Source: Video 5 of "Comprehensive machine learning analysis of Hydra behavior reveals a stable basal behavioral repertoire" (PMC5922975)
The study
The authors film freely behaving Hydra, a small freshwater cnidarian with a highly deformable body, label the behaviors by eye, and build a machine-learning pipeline that classifies behavior from motion and shape features in the videos.

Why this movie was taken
It is one of a set of example clips, each illustrating one of the behavior types that the authors labelled by hand. A single Hydra vulgaris polyp (AEP strain) moves freely in a plastic petri dish under a widefield dissecting microscope; the caption mentions no stimulus. There is no fluorescent marker: light from the side makes the animal bright on a dark background. The paper divides the animal into a body column and tentacles; the mouth is at the tentacle end and the foot at the opposite end. Single panel, recorded at 5 Hz; the caption says playback is accelerated 20-fold. The file has 39 frames, and the printed clock runs from 0.0 to 24.4 sec; the exact interval between frames is not stated. No scale bar.

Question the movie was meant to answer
How do the shape, length and position of the body and tentacles change over the clip, if at all, and with what timing?

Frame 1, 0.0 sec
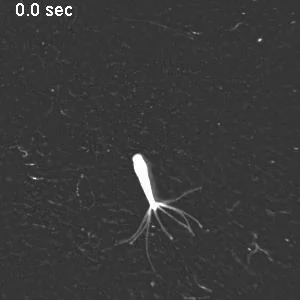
A Hydra polyp is essentially a water-filled tube, with an adhesive foot at one end and a mouth ringed by tentacles at the other. Its wall is two epithelial layers separated by an elastic mesoglea, and these epithelial cells are also its muscle. From other work, ectodermal cells carry fibres running along the body that shorten it, while endodermal cells carry circular fibres that narrow and lengthen it, working against the enclosed fluid. Diffuse nerve nets coordinate them without a brain and can trigger movements spontaneously. Because no stimulus is mentioned, this clip asks which shape changes the animal makes by itself, and how quickly.

At the start the polyp is neither balled up nor stretched into a thread: its column is straight, several times longer than wide, and tapers from a broad, rounded foot end to a narrow neck below the mouth. About seven tentacles are extended and splayed, the longest exceeding the column, so their longitudinal muscle is probably largely relaxed. That spread is typical of a resting or prey-ready polyp, but some slightly swollen tips could also be touching the dish. One frame cannot show whether the foot or the tentacles are anchoring the animal, or whether it is already moving.

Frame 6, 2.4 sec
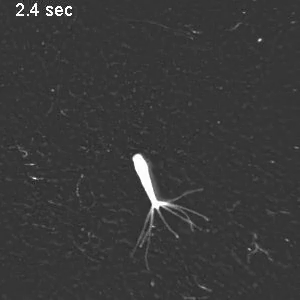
The polyp is gently swaying its head and sweeping its tentacles, while its foot end stays in place. This supports the foot as the anchor, and the tips that swing freely are clearly not fixed to the dish. Over 2.4 sec the head shifts only slightly as the column tilts, with at most a trace of shortening. This is far from a whole-body contraction, in which the column and tentacles would be expected to shorten strongly.

Most tentacles swing the same way around the mouth, gradually after an almost still first 0.4 sec. The outermost tentacle on one side travels farthest and straightens its bent tip, while the one on the opposite side barely moves. Tips moving much farther than the head suggests more than passive trailing. Probably, longitudinal ectodermal fibres shorten unevenly around the neck and tentacle bases, turning the head and bending the tentacles. A weak water current could contribute, though the motion differs between tentacles.

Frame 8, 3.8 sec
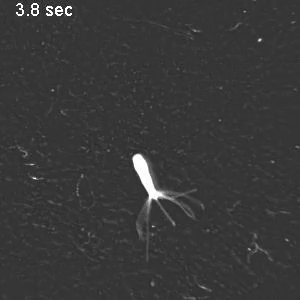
The polyp has switched from slow swaying to an abrupt longitudinal contraction. Its column holds its length until 3.2 sec, then shortens by roughly a sixth within the next 0.6 sec. The foot stays put, so the head is pulled toward it, and the column and neck thicken as the trapped fluid is displaced sideways. Tilting out of the focal plane could shorten the outline, but would not explain this thickening.

Probably the ectodermal longitudinal fibres are now firing together around the column, rather than unevenly as proposed for the sway. In other Hydra work, such contractions follow synchronous firing of a dedicated nerve net, which electrically coupled epithelial cells help to spread.

The tentacles respond unequally: some bow and smear as they move during the exposure, the middle one shortens slightly, and the longest keeps nearly its full length. Drag on trailing tentacles probably contributes alongside their own muscle. Whether this is one pulse or the start of a burst is not yet clear.

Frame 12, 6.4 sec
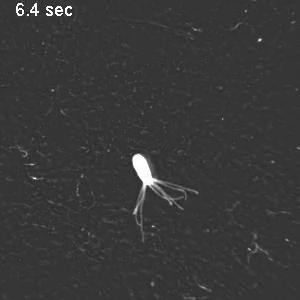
The polyp is deepening the contraction instead of relaxing after one twitch. Its column loses almost 30% of its 3.8 sec length, ending roughly 40% shorter than before the contraction began. Shortening stays fastest until about 4.4 sec, then continues more slowly without visible rebound. The stationary foot still anchors the pull, while the column broadens and its narrow neck is almost absorbed, as expected when longitudinal muscle shortens a fluid-filled tube.

This continued shortening argues against one brief pulse that quickly relaxes. In other Hydra work, repeated firing of the contraction-linked nerve net drives contraction bursts, so new pulses are probably adding tension before the muscle relaxes. Slow muscle shortening after the initial volley could look similar, since separate steps are not resolved here.

The tentacles shorten much less than the column: the longest and the middle one lose only about a tenth to a seventh. Most are drawn along with the retreating head and gather into a narrower fan, so the contraction is concentrated in the body wall.

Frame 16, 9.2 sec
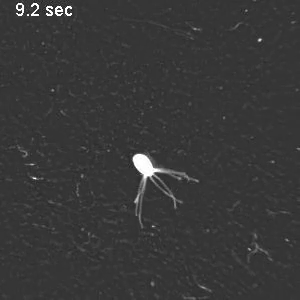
The polyp keeps contracting, but at a declining rate. Its column loses roughly another quarter of its length, leaving it less than half as long as before the contraction began. The shortening tapers off smoothly, with no rebound. The foot end stays fixed while the column broadens into an egg shape and its axis swings by about 15 degrees, roughly as expected if the longitudinal muscle is squeezing a retained fluid volume rather than emptying it through the mouth.

No second abrupt step is visible since the one near 3.8 sec. This smooth decay therefore does not show whether the contraction-linked nerve net is still pulsing or whether slow muscle mechanics is playing out one strong volley. In other work, that net's spikes came every 2–7 sec (PMC8144215), so either remains possible. The slowing probably reflects rising fluid pressure and wall stiffness, fading muscle drive, or fibres nearing their shortest working length.

The tentacles still lag behind: the longest shortens by only about a tenth, and the outermost is carried with the head at nearly constant length. One middle tentacle swings toward the outer group while a curved neighbour of the longest straightens, so the tentacles are still bending individually, perhaps with some passive drag.

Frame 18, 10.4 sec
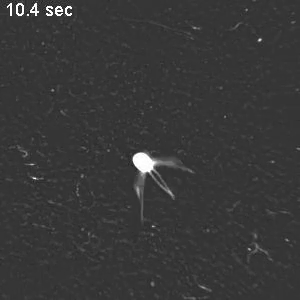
The polyp pauses and then contracts again, so the column's shortening comes in pulses rather than as one fading response. The column barely changes from 9.2 to 9.8 sec. By 10.4 sec it has shortened by roughly another tenth and widened into a nearly round body, with its foot end still anchored. This new step weakens my suggestion that the slowing meant the fibres were nearing their shortest working length. It supports a contraction burst, in which the contraction-linked nerve net probably fires again and recruits the ectodermal longitudinal muscle before the wall has relaxed.

The tentacles on both sides smear at mid-length as they bow and sweep during the exposure, as in the abrupt step at 3.8 sec, so the movement is fast. The paired middle tentacles stay sharp but shorten slightly and bring their tips together, whereas the longest is mostly pulled along with the head at little-changed length. Drag on the trailing tentacles probably adds to the bowing, so not all of it need be their own muscle.

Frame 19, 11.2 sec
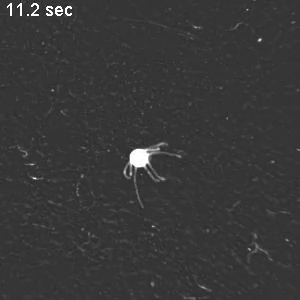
The polyp has followed the renewed pulse with a further strong contraction that now clearly includes the tentacles. The column shortens by about another 15% in 0.8 sec and becomes a ball. It widens by nearly a fifth at the same time, so the wall is still squeezing retained fluid sideways and there is no sign that much was expelled. The ectodermal longitudinal muscle is probably still being driven by the contraction burst, as another pulse or the rest of the last one. The foot-side edge shifts outward and the ball moves toward the foot's position, so the column may also be tipping upright over its foot, or the bulging wall may simply cover it.

The middle pair lose at least a third of their length, the outermost about a quarter and the longest about a fifth, and stubby neighbours appear on both sides. This updates my view that shortening is concentrated in the body wall: tentacle longitudinal muscle is probably recruited later, or more weakly. The tentacles splay and one hooks its tip back, probably from uneven shortening plus drag. Their sharper outlines suggest that the fast sweep is ending.

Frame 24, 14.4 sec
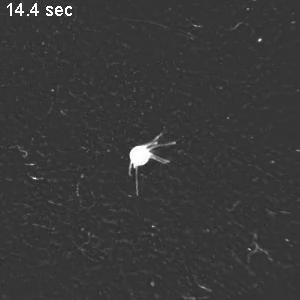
The polyp is now holding its column as a ball while the tentacles go on shortening, so contraction of the column and tentacles is offset in time. This supports later or weaker recruitment of tentacle muscle. Over 3.2 sec the longest tentacle loses about a third of its length, the middle pair about a quarter and the outermost about a tenth. They retract smoothly, slowing near the end, without the blurred sweeps seen earlier. The hooked tentacle unbends and its stubby neighbour shrinks to a nub.

The column has not stretched back out, which suggests that the ectodermal longitudinal muscle remains tense, through further pulses or slow relaxation. The ball becomes slightly larger instead of shorter, with a blunt bulge forming on the tentacle side. Hydra tentacles are hollow and open into the gut cavity, so they may be returning fluid to the column, though the head's changing tilt could also enlarge the outline.

The middle pair swings toward the outer tentacles while the longest swings away, widening the gap between them. A head turning toward the viewer, or uneven pull at the tentacle bases, could do this.

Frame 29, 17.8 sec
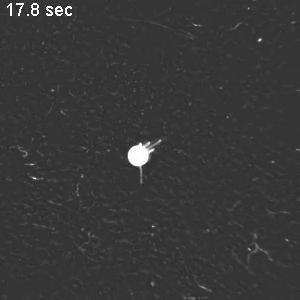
The polyp contracts again, this time mainly in its tentacles, while the column remains a ball. From 14.4 to 15.8 sec the tentacles mostly swing, and the longest bows while shortening only slightly. By 16.4 sec that tentacle has lost about a third of its length, the middle pair roughly half, and several others are stubs or no longer visible outside the ball. Little more shortening follows.

This nearly simultaneous step suggests a shared command to the tentacles' longitudinal muscle rather than the gradual retraction that seemed to be ending at 14.4 sec. Other work describes both whole-body contraction bursts and separate tentacle pulses (PMC8324302). Here the column takes part slightly: the blunt bulge on its tentacle side is pulled in and the ball widens by a few percent in the same step. That favours another pulse of the burst, acting on a column that has little shortening left to show.

The widening also fits some fluid returning to the gut cavity as the tentacles retract; flattening or tilt could contribute, and the wall may hide tentacle bases. The middle pair continues swinging toward the outermost tentacle, so the head may still be turning. The column does not stretch back out.

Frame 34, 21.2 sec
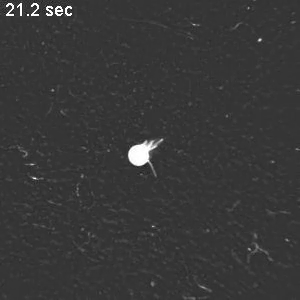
The polyp has stopped shortening, and its head and tentacles slowly reorient on the ball-shaped column. The ball's width and the lengths of the two longest tentacles barely change over 3.4 sec, so no new pulse is apparent. The head end, however, begins to re-emerge: the tentacles gather onto a short cone, and the outline along that direction grows by about a tenth to a fifth. The rest of the column does not narrow as it would in a true elongation, so the ectodermal longitudinal muscle probably keeps most of its tension, through slow relaxation or weak continued firing.

The longest tentacle swings smoothly by roughly 20 degrees toward the others, while its base travels about 40 degrees around the edge of the ball. This fits a turning head better than bending of that tentacle alone. The cone could be the neck beginning to relax, or the tentacle ring returning to a side-on view and partly reversing the spread that began by 14.4 sec; fused tentacle bases exaggerate its size. Uneven tension easing around the neck could cause both the cone and the turn, as could slight active bending. The emerging bases support the idea that the wall was partly hiding them.

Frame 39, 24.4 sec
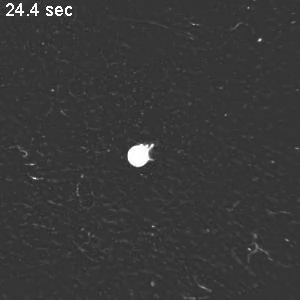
The polyp contracts again, so the standstill at 21.2 sec was a pause between pulses, not the end of shortening. Between 21.8 and 22.4 sec the longest tentacle collapses to less than half its length, and the tentacles opposite it shorten too, continuing until about 23.2 sec. The column joins in: the cone at the head is pulled back into the ball, which widens by about 3%, again fitting fluid pushed out of the hollow tentacles, or flattening. The longest tentacle's base also jumps back around the ball, undoing part of the slow turn. Afterwards the tentacles hold as stubs, the turn resumes, and the head side bulges slightly again.

Abrupt steps have now begun near 3.2, 9.8, 15.8 and 21.8 sec, roughly every 6 sec. In other work, neurons driving longitudinal contraction fired at intervals of about 2–7 sec (PMC8144215), so this rhythm strengthens the case for a contraction burst. Probably the contraction-linked nerve net fires repeatedly, and slow, partial relaxation between pulses preserves most of each gain. The column shortens first and the tentacles finish later. That net is reported to be absent from the tentacles (PMC8144215), so their muscle may be recruited indirectly or more weakly. Full re-elongation is not visible by the end, so this clip cannot show how or when the polyp recovers.

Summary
A Hydra polyp moves by setting epithelial muscle against the water in its gut. Longitudinal fibres shorten the column and tentacles, circular fibres lengthen them, and nerve nets coordinate both (known from other work). Here the polyp began elongated, with its tentacles spread, and swayed gently until about 3.2 sec. It then contracted: its column was roughly 40% shorter by 6.4 sec, an egg shape by 9.2 sec and a ball by 11.2 sec. The column widened as it shortened, as expected if most of the fluid was retained.

The tentacles followed later and unequally. Most of their retraction came after 10 sec, partly in steps near 16 and 22 sec, until only stubs remained at 24.4 sec. Between the later steps the polyp kept most of its gains, slowly turned its head and let a short bulge or cone re-emerge on the tentacle side. The steps near 16 and 22 sec pulled this back in and widened the ball slightly, so the column was still responding. Repeated firing of the contraction-linked nerve net, with slow and partial muscle relaxation, probably explains this staircase, but no neural activity was recorded. The column never stretched back out.

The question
The movie clearly answers how shape changes during contraction: the polyp goes from a slender column with splayed tentacles to a ball with stubs in about 21 sec. The column's outline loses roughly 60–65% of its length, almost all between 3.2 and 11.2 sec (frames 0.0, 6.4, 10.4 and 11.2). The longest tentacle loses roughly a fifth by 9.8 sec, three quarters by 17.8 sec and over 90% by 24.4 sec. The foot end stays put until about 10 sec, while the head is drawn toward it.

The answer is partial for true lengths, because tilt can foreshorten the animal and the ball can hide tentacle bases. Onset times are only good to about half a second. Recovery is not shown.

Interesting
1. The contraction advances in steps starting near 3.2, 9.8, 15.8 and 21.8 sec. A roughly 6 sec rhythm could reflect a pacemaker; published spikes of the neurons that drive longitudinal contraction are about 2–7 sec apart (PMC8144215). I am confident of the steps but only moderately sure of the rhythm, with three intervals. Calcium imaging of nerve nets and muscle at the full frame rate, over many bursts, would test it.

2. The column finishes before the tentacles, and the longest tentacle is among the last to collapse. The contraction-linked net is reported to be absent from the tentacles (PMC8144215), so their muscle may be recruited indirectly, more weakly or over several pulses. Separate tentacle pulses, known from other work (PMC8324302), could add to the late steps; drag is another alternative. I am confident of the delay, not its cause. Calcium imaging of ectodermal muscle in both regions would separate late activation from slow mechanics.

3. The final ball lies centred over the original foot position, with the tentacles emerging on a different side. The polyp may have pulled itself upright over its anchored foot, so that we look partly down its axis. I have low to moderate confidence; foot slippage or bending could look similar. A simultaneous side-view camera and a dye mark on the foot would decide.

